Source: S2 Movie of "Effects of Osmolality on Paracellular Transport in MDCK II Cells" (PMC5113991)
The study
The authors change the osmolality of the solution on the apical or basal side of cultured MDCK II (dog kidney) epithelial sheets and test how this affects ion passage between cells, tight junction proteins and the cell surface.

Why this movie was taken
It is live imaging of a tight junction protein under the 'apical hyposmotic' condition (apical NaCl halved, osmolality not adjusted with sucrose); S1 Movie is the 'apical isosmotic' counterpart and S3 Movie a second example of this condition. The cells are a stable clone expressing dog claudin-2, a tight junction channel protein, tagged with fluorescent Venus, on top of their own claudin-2. Single greyscale panel; brighter means more Venus-claudin-2. Cells were grown for 6 days on the reverse side of a filter insert and imaged at 37°C with a 60× lens and CCD camera. Imaging began immediately after the solution change, one frame every 30 s for 30 min; the printed clock (00:00 to 00:30) is therefore read as hours:minutes. No scale bar in the frames.

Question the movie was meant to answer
Does the claudin-2 signal at cell-cell contacts change over time under the apical hyposmotic condition, and if so, how and where?

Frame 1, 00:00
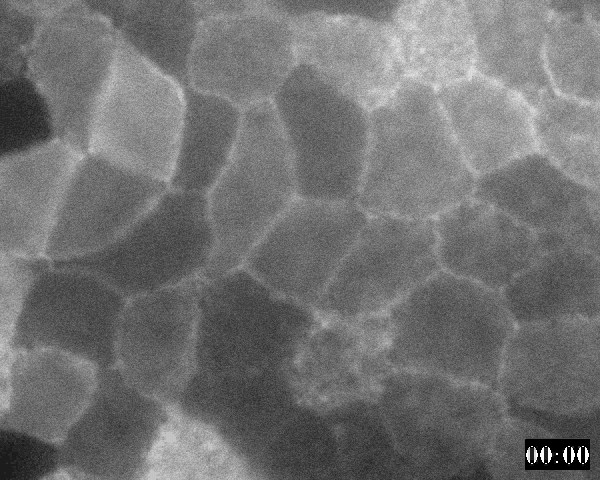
These MDCK II cells form a one-cell-thick kidney epithelium, sealed near the apical surface by a belt of tight junctions. Claudin-2 strands in adjoining membranes pair across the gap to form pores, known from other work to pass small cations such as Na⁺, and also water. Halving apical NaCl without replacing the lost osmolality lowers both the apical salt concentration and the osmolality, so water is drawn from the apical side toward the cells and the basal side. The movie asks whether claudin-2 at the contacts responds to that stress; the isosmotic counterpart helps separate osmotic effects from those of low NaCl.

At the start, the sheet is confluent, and Venus-claudin-2 outlines most polygonal cells in thin, largely continuous, often slightly wavy lines that meet at cell corners. Some contacts in the close-up are broad and hazy, probably because lateral membrane slopes through the focal plane. Neighbours differ greatly in brightness, so the clone evidently carries uneven amounts of the tagged protein. The diffuse signal across cell bodies may combine intracellular protein with out-of-focus membrane, while a few cells look granular, perhaps from vesicles or surface folds. I see no clear swellings at the contacts, making this a near-baseline reference, although the solution has already been changed.

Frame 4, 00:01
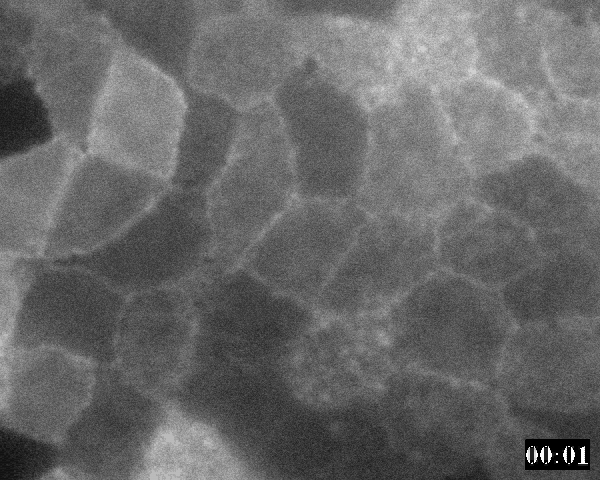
Water entering from the diluted apical side is probably already prising membranes apart locally. Within about 30 seconds, small rounded spots lacking Venus-claudin-2 appear at a few sites. The clearest, at the tip of the dim, elongated cell near the centre of the sheet, persists and is darker than that cell itself. Fainter ones sit at other corners and, midway along one contact, between the rounded polygonal cell in the upper right and its large pale neighbour. They are best read, tentatively, as fluid pockets between cells or inward bulges of membrane, fed by water crossing the cells and perhaps claudin-2 pores faster than it drains basally. A vacuole inside one cell could look similar.

Venus-claudin-2 still outlines most cells, but several contacts are fainter and less sharp, especially around the large pale cell. Cell swelling may have shifted the junctions out of focus, and bleaching may contribute, so this is not yet evidence of claudin-2 loss. Cell outlines and neighbours are otherwise essentially unchanged.

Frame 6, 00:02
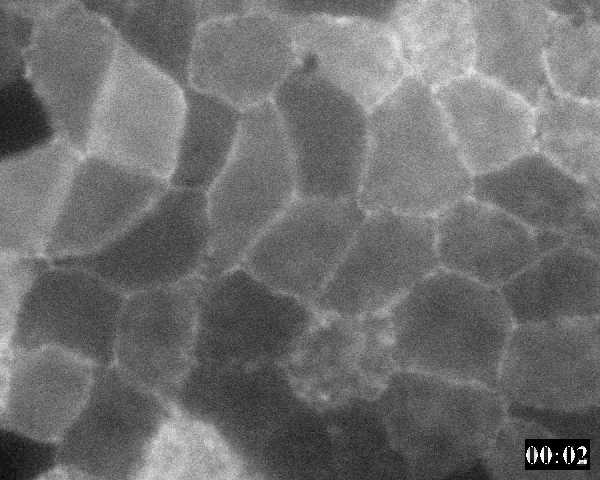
The epithelium keeps its claudin-2 belt through this minute: Venus-claudin-2 contacts that had looked hazy, especially among the cells in the upper and right parts of the sheet, steadily return as sharp, continuous lines meeting at cell corners. Recovery this fast and over so many cells fits junctions coming back into focus better than new claudin-2 arriving, so the earlier fading was mostly focal rather than loss or bleaching. The bright cell at the top also loses its granular texture as its borders sharpen, suggesting that the focal plane had crossed its folded apical surface. Swelling that changes cell height could move the junctions this way, but so could stage drift.

The dark spot at the tip of the dim elongated cell survives the refocusing, so it is probably a real structure, still consistent with a fluid pocket. It has barely enlarged, and cells keep their neighbours; widespread separation of contacts is not evident yet.

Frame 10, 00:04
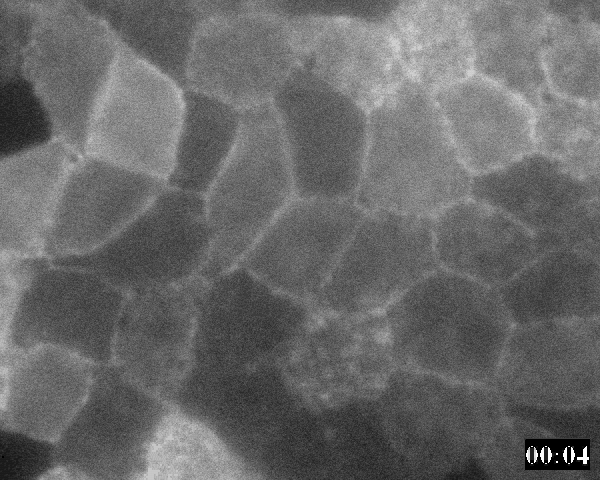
The epithelium keeps its junctional belt, and lasting claudin-2 loss is still not shown. Venus-claudin-2 contacts stay crisp to about 00:03, then soften again by 00:04, mostly in the upper and right cells, while the bright top cell regains its granular texture. Their return together supports the earlier idea that these cells' folded apical surface is moving into focus. Cells may be changing height as they take up water and adjust volume, but stage drift remains possible.

The dark spot at the tip of the dim elongated cell fades and narrows, beginning while nearby contacts are still sharp. It may be a fluid pocket draining, or may lie at a different depth from the junctions, so it is not steadily growing. New, tiny dark gaps beside the bright diamond-shaped cell and at a corner in the close-up are possible early pockets. A small claudin-2-rimmed profile in the close-up, clearest at 00:03, blurs away with focus; it could be a narrow cell apex or a pocket.

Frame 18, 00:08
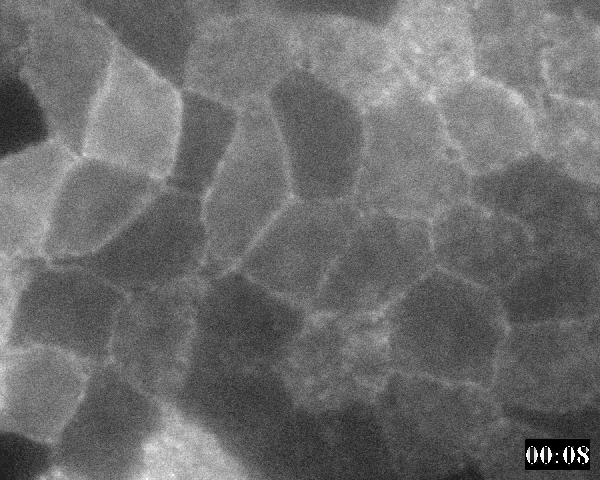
Fluid is probably collecting locally along a cell-cell contact. Between the bright, rounded polygonal cell and its large pale neighbour, a dark gap opens between 00:06 and 00:07 and by 00:08 is a tiny compartment rimmed by Venus-claudin-2. A fainter gap had opened and closed at this same place in the first two minutes, so the site probably gives way repeatedly. Its position midway along the contact suggests membranes bulging apart while claudin-2 stays around them; water crossing down the osmotic gradient could inflate such a pocket or bleb, though a vacuole pressed against the contact remains possible. The gap shows even while nearby contacts are most blurred, so refocusing does not explain it. A small dark spot, faint earlier, also becomes clear at a corner on the rounded cell's far side.

Elsewhere, Venus-claudin-2 lines fade until about 00:06–00:07, then substantially return by 00:08 along the same borders. That reversal again argues against lasting claudin-2 loss and fits movement in depth, from cell-height changes or drift. The tiny gap beside the bright diamond-shaped cell is no longer evident, so small openings need not grow. Cells keep their neighbours, and the sheet stays joined.

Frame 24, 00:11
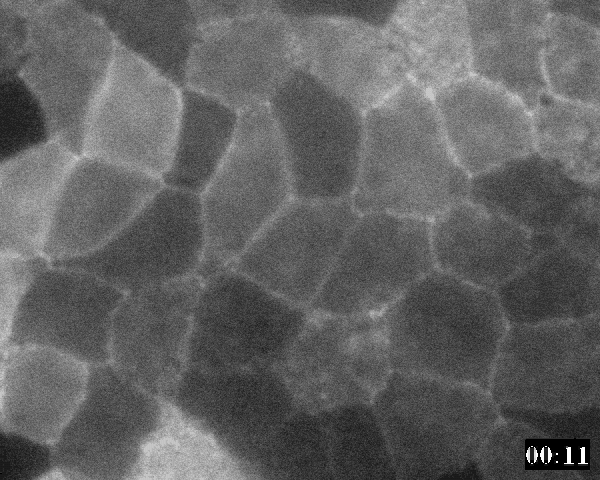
The sheet seems to resolve one fluid pocket while another lasts. The tiny compartment between the rounded cell in the close-up and its large pale neighbour is gone within about a minute, and Venus-claudin-2 then runs along that contact as one continuous, straighter line. The pocket may have drained or collapsed and let the membranes meet again, but it may also have left the focal plane, so the earlier note's filling pocket was at most brief.

On the rounded cell's other side, a small dark spot at a corner between neighbouring cells becomes distinct by about 00:09 and persists to 00:11 without clear growth. Its persistence while nearby borders sharpen makes a real pocket or vacuole more likely than blur. Corners, where three cells meet, are plausible weak points for fluid to part membranes.

Venus-claudin-2 borders sharpen across much of the upper and right sheet, and one corner of the rounded cell becomes a bright punctum. Improving focus probably explains most of this, though local claudin-2 clustering is possible. The junctional network remains continuous.

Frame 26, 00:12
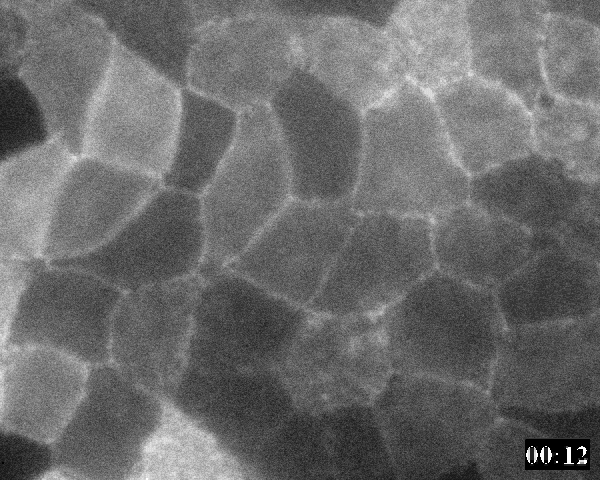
The sheet holds its claudin-2 belt while one probable fluid pocket enlarges. The dark spot at the corner beside the rounded cell, in the upper right of the sheet, grows about half again in area within a minute, while neighbouring Venus-claudin-2 borders become clearer. Growth in such sharp surroundings favours a real pocket or vacuole over blur, and suggests water is entering it somewhat faster than it drains.

The bright punctum at the rounded cell's other corner stays about equally bright and only stretches a little along the contact. Junction strands that converge there are a sufficient explanation, so it is not good evidence of claudin-2 gathering into a cluster.

Venus-claudin-2 contacts sharpen over most of the sheet, including the curved border between the mid-grey cell and its dark, wedge-shaped neighbour, and no dark gap opens along them. This is probably the junctional level coming into focus rather than claudin-2 arriving. Cells keep their neighbours.

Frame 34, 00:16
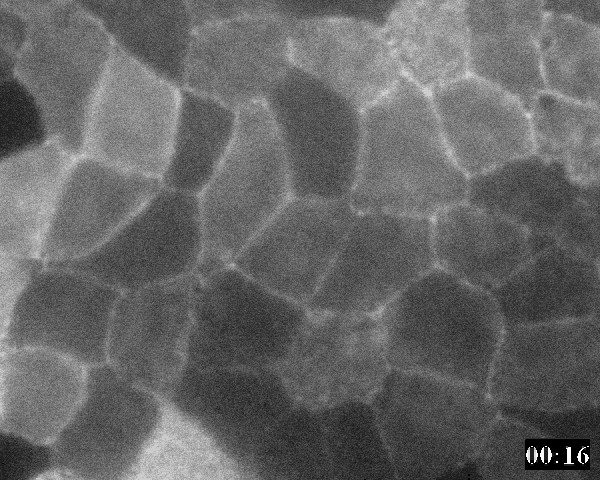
The fluid space beside the rounded cell swells and then partly subsides, so water is probably entering it faster than it leaves, and later the reverse. The dark spot at that corner darkens from about 00:13, is widest and wedge-shaped near 00:15, then looks smaller and paler by 00:16. Adjacent Venus-claudin-2 borders stay sharp or sharpen meanwhile, so simple blur is a poor explanation. The claudin-2 line now runs along one edge of the spot, placing it largely on the granular neighbour's side. That fits a pocket pushing into this cell, but keeps a vacuole inside it possible.

Two smaller changes accompany it. A tiny dark spot beside a contact near the upper right, faintly present some ten minutes earlier, is clear again from about 00:14 to 00:16. By 00:16 the dark, notched cell below the pocket also has a small rounded recess where its border meets the pale cell, perhaps the start of another space.

Elsewhere, the broad, mottled contact above the dim elongated cell narrows to a line, and the granular cell lower in the sheet loses its bright patches, probably through refocusing onto junctions. The claudin-2 network stays continuous, so any swelling remains local.

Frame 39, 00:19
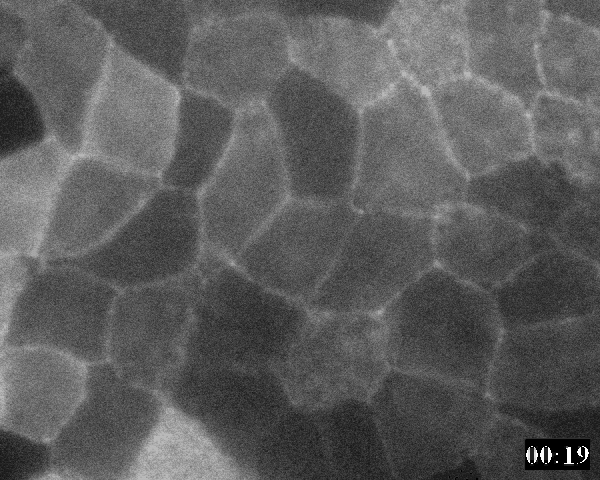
The fluid space at the corner beside the rounded cell empties or collapses over about two minutes, completing the shrinkage that began by 00:16. The dark spot flattens against the Venus-claudin-2 line by 00:17, is a small dark remnant at 00:18 and is only a faint shade by 00:19. That line remains continuous, so the space vanishes without visible rupture or loss of this contact. Gradual shrinkage fits a pocket draining, probably toward the basal side, or membrane recoiling, better than sudden fusion of a vacuole with the cell surface, though movement out of the focal plane would look similar. The tiny spot near the upper right has gone too.

Meanwhile a rounded recess persists where the dark, notched cell meets the pale cell at the far right. It is about as dark as the notched cell, so it could be a space opening between the two cells or simply an outward bulge of the notched cell.

Just below the large pale cell, the lower cell's upper border becomes a broader, mottled band, while contacts nearby remain sharp. This is probably sloping or folded membrane entering focus rather than claudin-2 dispersing. Cells keep their neighbours, so the swellings so far are local and reversible.

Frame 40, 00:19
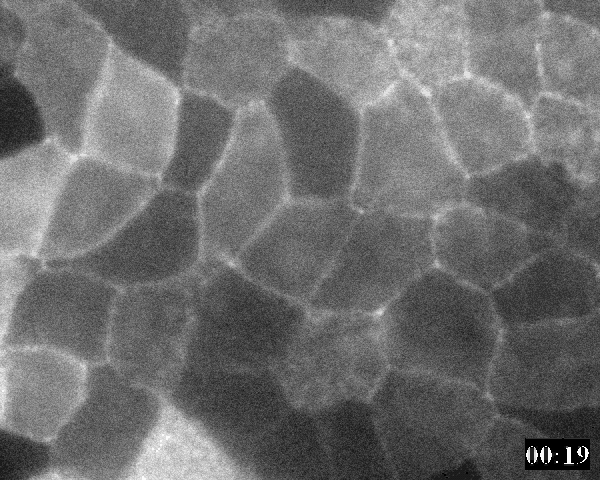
One new fluid space probably begins to open while the older one stays shut. Where the dark, notched cell meets the pale cell at the far right, the rounded recess becomes darker than the notched cell itself, so it is unlikely to be merely a bulge of that cell. Water may be collecting between the two cells, although a vacuole or a shift in depth remains possible. The pocket beside the rounded cell stays closed, and the Venus-claudin-2 border there remains continuous.

Venus-claudin-2 looks brighter at contacts and across cell bodies alike, which points to a change in overall image brightness rather than claudin-2 being recruited to junctions. The corner where the bright diamond-shaped cell meets its neighbours stands out a little more as a compact spot. Junction strands converging at that corner and coming into focus could explain it, and one time point is too little to call it clustering. Cells keep their shapes and neighbours, so the junctional belt is holding under the continuing hyposmotic stress.

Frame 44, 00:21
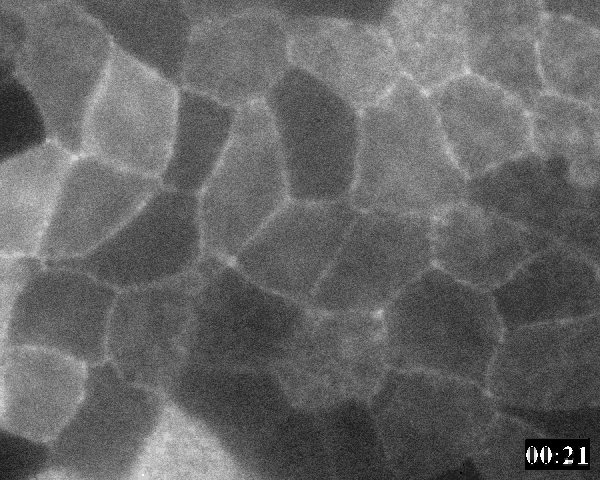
A fluid space grows at the far right of the sheet while the pocket beside the rounded cell does not refill. Where the dark, notched cell meets the pale cell, the recess enlarges steadily from 00:19 and by 00:21 is a round spot clearly darker than the notched cell. The pale cell wraps its far side as a small rounded lobe, as it would if the space were pushing into it. Osmotic water entering faster than it drains would fit; a vacuole remains possible. At the lower left, a second, much smaller dark spot appears just inside a contact by 00:21, so spaces can start at separate sites while others rest.

Elsewhere, Venus-claudin-2 contacts soften and dim slightly, mostly in the upper and central sheet, while several cells look more granular. Uneven cell height or a tilted sheet shifting through the focal plane would explain this better than claudin-2 loss. The bright corner spot of the granular cell below centre stays compact despite the softening, as does one at the lower left corner of the mid-grey central cells, so claudin-2-rich membrane may be concentrated at these corners. Cells keep their neighbours.

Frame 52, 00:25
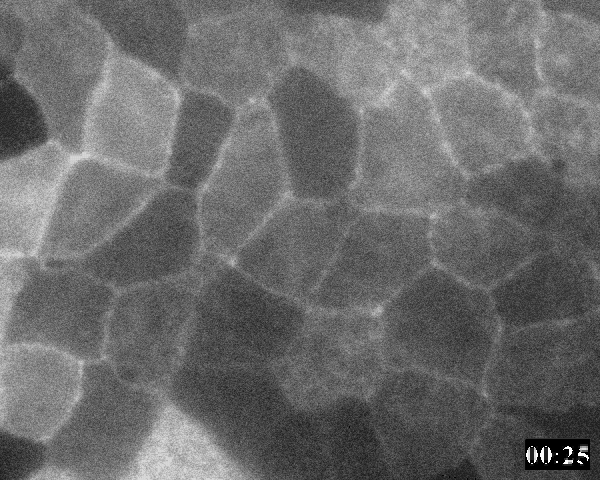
The rounded, fluid-like space between the dark, notched cell and the pale cell reaches its peak and then subsides. Already round at 00:21, it is largest at about 00:22–00:23, darker than the notched cell itself, shrinks a little by 00:24, and is much smaller by 00:25. Its boundary stays round while it shrinks. Osmotic water entry outpacing drainage, then the reverse, would fit, as at the nearby earlier pocket, though a vacuole or movement in depth remains possible.

The small dark spot just inside a contact at the lower left persists and deepens to 00:25, so one space can fill while another empties; the balance of water entry and drainage is probably set locally rather than across the whole sheet. Beside a corner farther left, the narrow dark slit between two Venus-claudin-2 lines, present since the first minutes, shows a slightly rounder dark patch, too small to call a new pocket.

Venus-claudin-2 blurs between the upper granular cells but stays clear around the rounded cell, which suits uneven focus. The network remains continuous, and swellings stay local.

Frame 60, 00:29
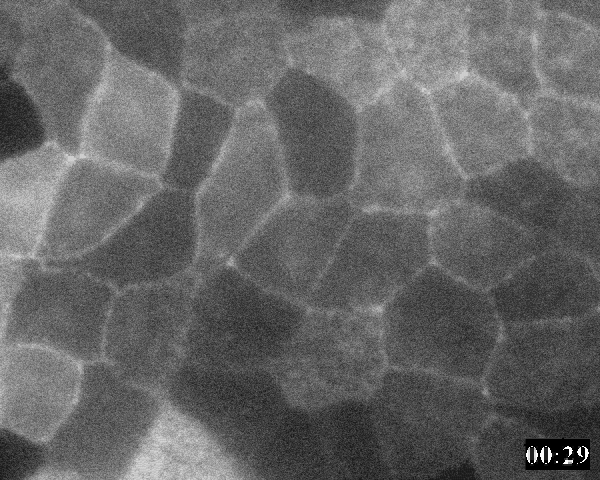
The sheet closes its late fluid spaces and reaches nearly 30 minutes of hyposmotic stress with its claudin-2 belt intact. The pocket beside the dark, notched cell is a mere dot at 00:26, then vanishes and does not reopen; the notched cell's border there becomes smooth again. The small spot just inside a contact at the lower left, which lasted about six minutes, fades from 00:28 and has gone by 00:29. Drainage or membrane recoil would explain both, though movement in depth or a vacuole fusing with the surface remains possible. The dark slit at the left-hand corner is still there between two Venus-claudin-2 lines, as at the beginning, so it is probably a standing feature such as two membranes at different depths.

Venus-claudin-2 borders sharpen again among the upper-right cells and along the granular cell below centre, without obvious new clusters, so refocusing is likelier than recruitment. Cells keep their neighbours. The response seen here is therefore local, short-lived swelling at corners and contacts, without clear lasting claudin-2 loss. The isosmotic counterpart shows no comparable rounded spaces and the second hyposmotic movie does, so the osmotic change is the likely trigger.

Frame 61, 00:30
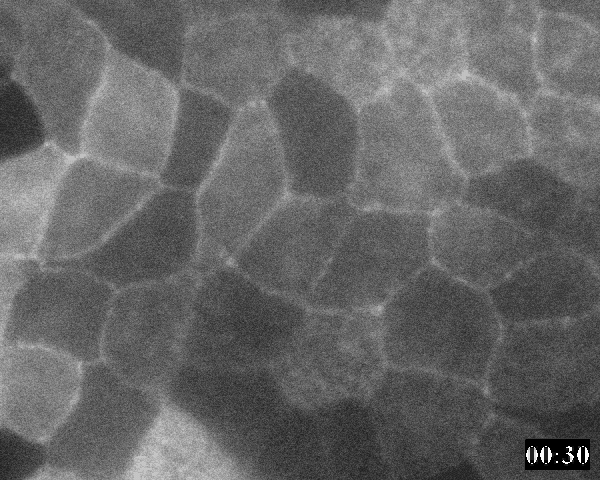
The sheet ends the recording sealed and essentially unchanged over this last interval. No fluid space opens or refills: the corner beside the rounded cell and the junction beside the dark, notched cell both stay closed, and the left-hand slit remains a faint gap between two Venus-claudin-2 lines, as in the first minutes. That long stability makes two membranes at slightly different depths likelier than a draining pocket.

Venus-claudin-2 lines soften slightly among the upper cells, whose bodies look a little more granular, and around the bright diamond-shaped cell. As before, this fits a small shift toward the folded apical surface better than claudin-2 leaving junctions.

After 30 minutes, claudin-2 still outlines the same neighbours. The clearest change in this movie was local: small dark spaces appeared and closed at some corners and contacts, probably where osmotic water briefly accumulated faster than it drained. More slowly, a few wavy contacts, such as the lower border of the mid-grey central cell, have become straighter than at the start, and a few corners have become brighter. Signal at the contacts fluctuated with focus, so a modest change in claudin-2 amount cannot be excluded.

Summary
MDCK II cells form a sheet sealed by tight junctions, where claudin-2 makes pores that pass Na⁺ and water (reviewed in PMC6888685). Diluting the apical solution should drive water through cells, and probably these pores, toward the basal side. If water reaches the space between cells faster than it drains, membranes there may bulge. Venus-claudin-2 outlined the same neighbours from 00:00 to 00:30, so the belt held. Small dark, rounded spaces appeared and closed at corners and contacts: at the tip of the dim elongated cell (within 30 seconds, fading after 00:03), along the rounded cell's contact with the large pale cell (briefly in the first two minutes and again at about 00:06–00:08), at the rounded cell's opposite corner (distinct from about 00:08, widest near 00:15, gone by about 00:19), beside the dark, notched cell (starting as a recess by 00:16, largest at 00:22–00:23, gone after 00:26), and just inside a contact at the lower left (00:21–00:28). Fluid pockets or pressure-driven blebs are the likeliest reading, though vacuoles remain possible. Contacts blurred and sharpened repeatedly, probably because cell height or stage position changed. Spaces filled and closed at different times while the gradient presumably persisted, so water entry and drainage are probably balanced locally.

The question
Yes, locally: the claudin-2 signal changes in shape at some contacts, but shows no clear lasting loss. Bleb-like spaces bordered by Venus-claudin-2 come and go at corners and along contacts, each for a few minutes. The isosmotic movie shows no comparable spaces in 30 minutes, though its focus is poorer early on, while the second hyposmotic movie shows at least three, so low apical osmolality is the likely cause. A few wavy contacts also become straighter, most clearly the lower border of the mid-grey central cell, from about 00:10 onward. Some contacts in the isosmotic movie straighten too as focus improves, so this part cannot be assigned to osmolality here. Shifting focus and possible bleaching prevent measuring claudin-2 amount, and imaging began only after the solution change.

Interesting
1. The spaces close while the sheet remains joined. Cells may recoil through actomyosin, or fluid may drain basally. In endothelium, pressure-driven inward blebs acquire a contractile actin and myosin shell (PMC9944300), and the authors report strong Lifeact signal at the circular structures here, so recoil is plausible. I am fairly sure the spaces are transient, but unsure of the cause. Fast confocal stacks with a basal fluid dye and a membrane marker would separate pockets, blebs and vacuoles; blocking myosin would test recoil.

2. Several spaces arise at or near corners where three cells meet, but one opens twice at the same point midway along a contact. Weak points may therefore be local rather than only tricellular. With so few events, confidence is low. Counting events per contact length, with tricellulin labelled and in claudin-2 knockout cells, would test whether corners and claudin-2 water flow matter.

3. Two corners, of the granular cell below centre and of the mid-grey central cell, become compact bright spots by about 00:20 and are still about twice as prominent at 00:30 as at the start, at similar overall sharpness. Claudin-2 strands may gather there, or membrane may fold or enter focus. Confidence is low to moderate. Volume imaging with ZO-1 and photobleaching recovery would distinguish stable clustering from geometry.

